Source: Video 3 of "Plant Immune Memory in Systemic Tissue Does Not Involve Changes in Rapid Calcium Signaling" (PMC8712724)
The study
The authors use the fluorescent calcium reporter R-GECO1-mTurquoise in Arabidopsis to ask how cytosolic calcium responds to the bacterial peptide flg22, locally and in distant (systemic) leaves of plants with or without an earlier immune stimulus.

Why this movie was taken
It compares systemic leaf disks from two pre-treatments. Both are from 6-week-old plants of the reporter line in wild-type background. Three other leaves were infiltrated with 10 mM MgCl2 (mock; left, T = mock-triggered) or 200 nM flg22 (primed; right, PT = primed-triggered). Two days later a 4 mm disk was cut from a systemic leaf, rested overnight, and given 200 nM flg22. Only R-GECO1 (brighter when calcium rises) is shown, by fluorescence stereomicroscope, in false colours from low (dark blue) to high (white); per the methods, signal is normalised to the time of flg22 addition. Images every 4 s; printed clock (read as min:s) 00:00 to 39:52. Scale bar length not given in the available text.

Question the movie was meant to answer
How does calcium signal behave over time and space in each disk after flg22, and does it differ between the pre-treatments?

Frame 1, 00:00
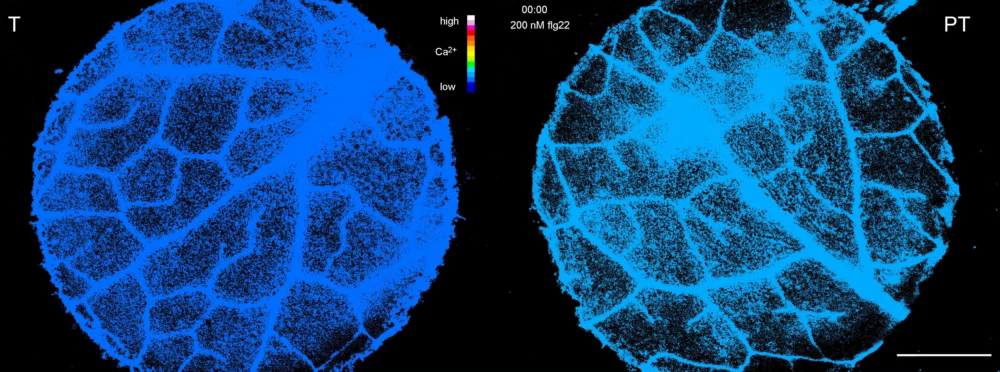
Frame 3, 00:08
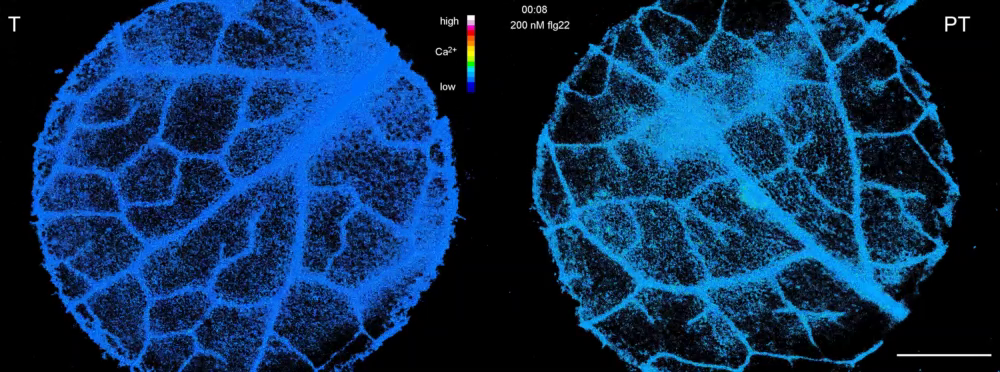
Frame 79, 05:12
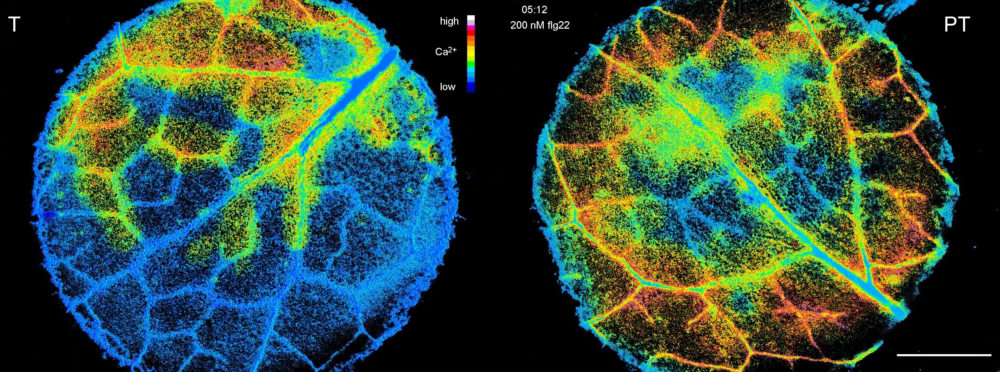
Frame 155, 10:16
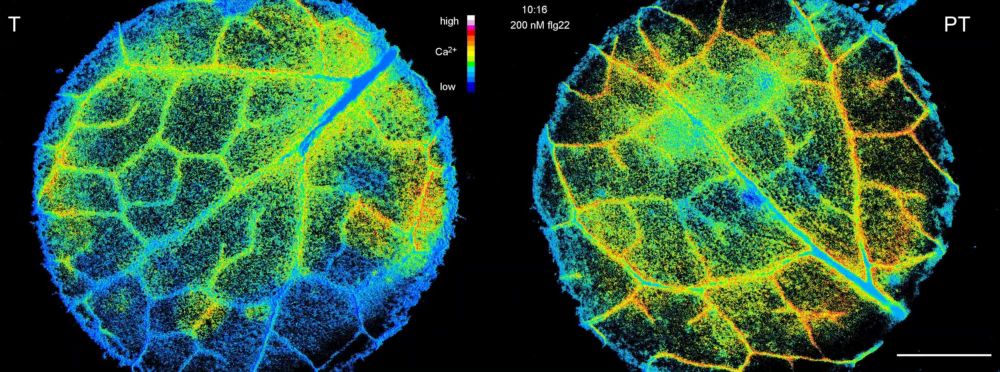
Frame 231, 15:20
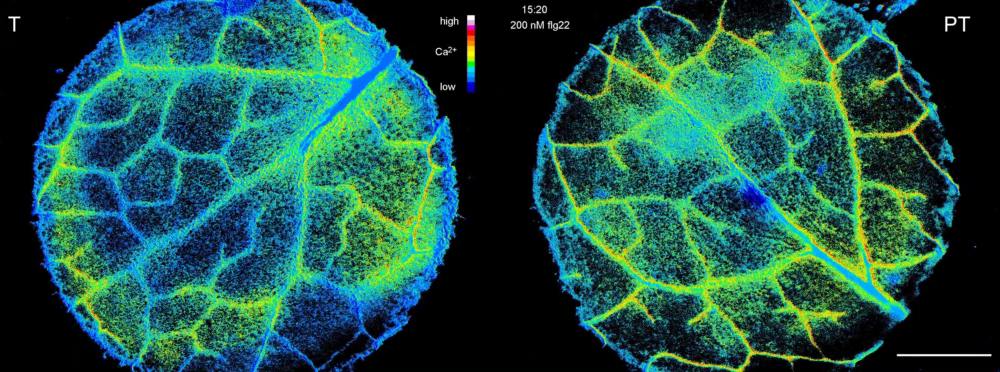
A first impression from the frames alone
The first response spreads from discrete foci at about the same slow speed as the much later second pulse. Seen: 200 nM flg22 bathes the disk, yet calcium starts at separated specks that widen into patches and merge, with new specks igniting ahead of the front. The notes put the spread at about 1 µm/s for both the first foci and the 31-40 min pulse. Inference: if fresh peptide diffusion set the first speed, a second pulse long after addition need not share it. A similar speed hints at a common relay step, while independent ignitions favour local entry points, so both may act.

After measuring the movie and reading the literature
Calcium response to flg22 spreads from scattered spots
In two leaf disks bathed in a bacterial peptide, calcium rises first at dozens of scattered spots that widen at about 1-2 micrometres per second, and one late patch about 31 minutes after addition widens too, but more slowly and at a steadier pace.

flg22 is added to the whole bath, yet neither of the two disks responds as a sheet. Calcium appears at isolated specks that become round patches and merge. Arrival maps mark 69 and 68 ignition points, about six per square millimetre, and 87 of 121 testable ones light up more than 100 um from active tissue. Their number alone is not evidence, because a randomised map gives more minima; the visible widening discs and the skew of the map are. The source paper already mentions inward movement, local spots and the two explanations, access or propagation.

The headline, one speed for first and late responses, does not hold for the best late event. At half-maximum, early fronts move at a median 1.29 (mock) and 1.59 um/s (primed). The late primed disc moves at 0.92-0.99 to 280 um, and 87 of 101 early foci exceed 0.98. Local speed in the same patch of leaf was 1.59 the first time and 0.88 the second, the first inflated by collisions. Sixteen smaller late patches, in both disks, are noisy, with medians of 1.06-3.76 um/s, so late spread as a class is not uniformly slower.

Front shape also differs. The late disc is linear to 280 um, then slows. Early arrivals are best described as accelerating in 52 of 101 foci (76 of 106 at a fixed threshold), whereas simulated constant-speed fronts through the same code were mostly recovered as linear. Simple square-root spreading was best in only 17 of 101, against 45 of 51 simulated square-root fronts. So plain point-source diffusion is unlikely, but a steady relay is not shown either. Acceleration is what continuing delivery from the bath would add.

Access clearly matters in the mock disk: its response sweeps down at about 7 um/s, faster than fronts near 1.3 um/s could achieve without new ignitions. The primed disk has no such sweep. In peel Movie 2 apparent guard-cell pairs fire first, consistent with stomata as entry or sensitive sites, though disk foci are far sparser than stomata.

The late disc began about 31 min after addition, 467 um from any early focus, in late-responding tissue. Its speed resembles the 1.0 um/s trichome wave of PMC8904797. It is one event in one disk; its cause and any link to priming are untested.

Verdict: scattered foci and slow fronts are real in both disks; the common-relay inference is not supported. Deciding tests, not possible here: uniform infiltration, labelled flg22, relay-deficient lines and an inactive-peptide movie.

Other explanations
A. flg22 diffusion and flow alone (about 40%). For: apparent r2/4t of 45-75 um2/s is not absurd beside published apoplastic values (34 um2/s carboxyfluorescein diacetate, 116 um2/s wound glutamate); accelerating arrivals fit continuing bulk delivery. Against: simple point-source sqrt-time spread is rejected for most foci (r-squared best in only 17/101 and 13/106, against 45/51 simulated). Replenished sources, flow or a moving delivery front are not excluded.
B. Stomata as access or first-responding sites (about 45%, compatible with the best explanation). For: apparent guard-cell pairs fire first in Movie 2. Against: foci (about 6 per mm2) are far sparser than stomata (established knowledge); one CPK5-overexpressor peel only, identity judged by shape.
C. Mechanical or trichome waves (about 10% early; about 25% for the late disc). For: published trichome wave 1.0 um/s, close to the late disc. Against for early foci: mean response to inactive flg22 is nearly flat (Fig. 5A, n=3), although means could hide spots.
D. Imaging artefact or one growing blurred spot (about 3-5%). Against: half-maximum arrival still travels, moving edge in the late kymograph, no repeated frames.
E. Late pulse re-uses early access points (about 15%). Against: main late disc began 467 um from any early focus, in tissue at the 0.89 quantile of first arrival; 17 late origins are no nearer early foci than chance (162 um; null 136-256). For: several smaller patches began within 100 um of an early focus (3 of 17).

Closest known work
Nearest, opened: PMC8904797 (passages): calcium wave spreading concentrically from a flicked trichome at 1.0 um/s in GCaMP3 Arabidopsis. Same: circular wave, nearly the late disc's speed. Differs: mechanical trigger, known origin, no flg22 wave in the passages read.
PMC8712724 (source, opened): same movie; reports inward spread, local spots and both explanations; no speeds, counts or late disc.
PMC9586480 (opened in passages): local leaf waves, initial 7.5 (wound) and 11.8 (touch) um/s, slowing, attributed to amino-acid diffusion. Differs: faster, decelerating, no flg22 in the passages read.
PMC7662696 and PMC5444442: search hits only, not opened.
Left as new: measured focus density, early speeds and front shape in two disks, and one late disc away from early foci.

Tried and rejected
Two hand-placed T centres were off-centre and gave meaningless or negative speeds; discarded. Hand-picked foci out to 320 um gave T~r^0.5 and I had put this down to merging; restricting rings to each focus's own basin still leaves acceleration best in 52/101-76/106, and with 95% complete rings in 43/75 (half maximum), so merging alone may not explain it and my earlier 'mostly linear' wording is withdrawn. Minima count against the phase-randomised null went the wrong way. Foci are not on brighter tissue by a crude density proxy (percentile 0.48 in both). Global edge-inward fit: wrong sign in T, R2 only 0.13 in PT, so the authors' inward movement is not clearly recovered here. Movies 1-2 speeds use a crude colour proxy and 8 s sampling. A last literature search was refused, so the search is limited.

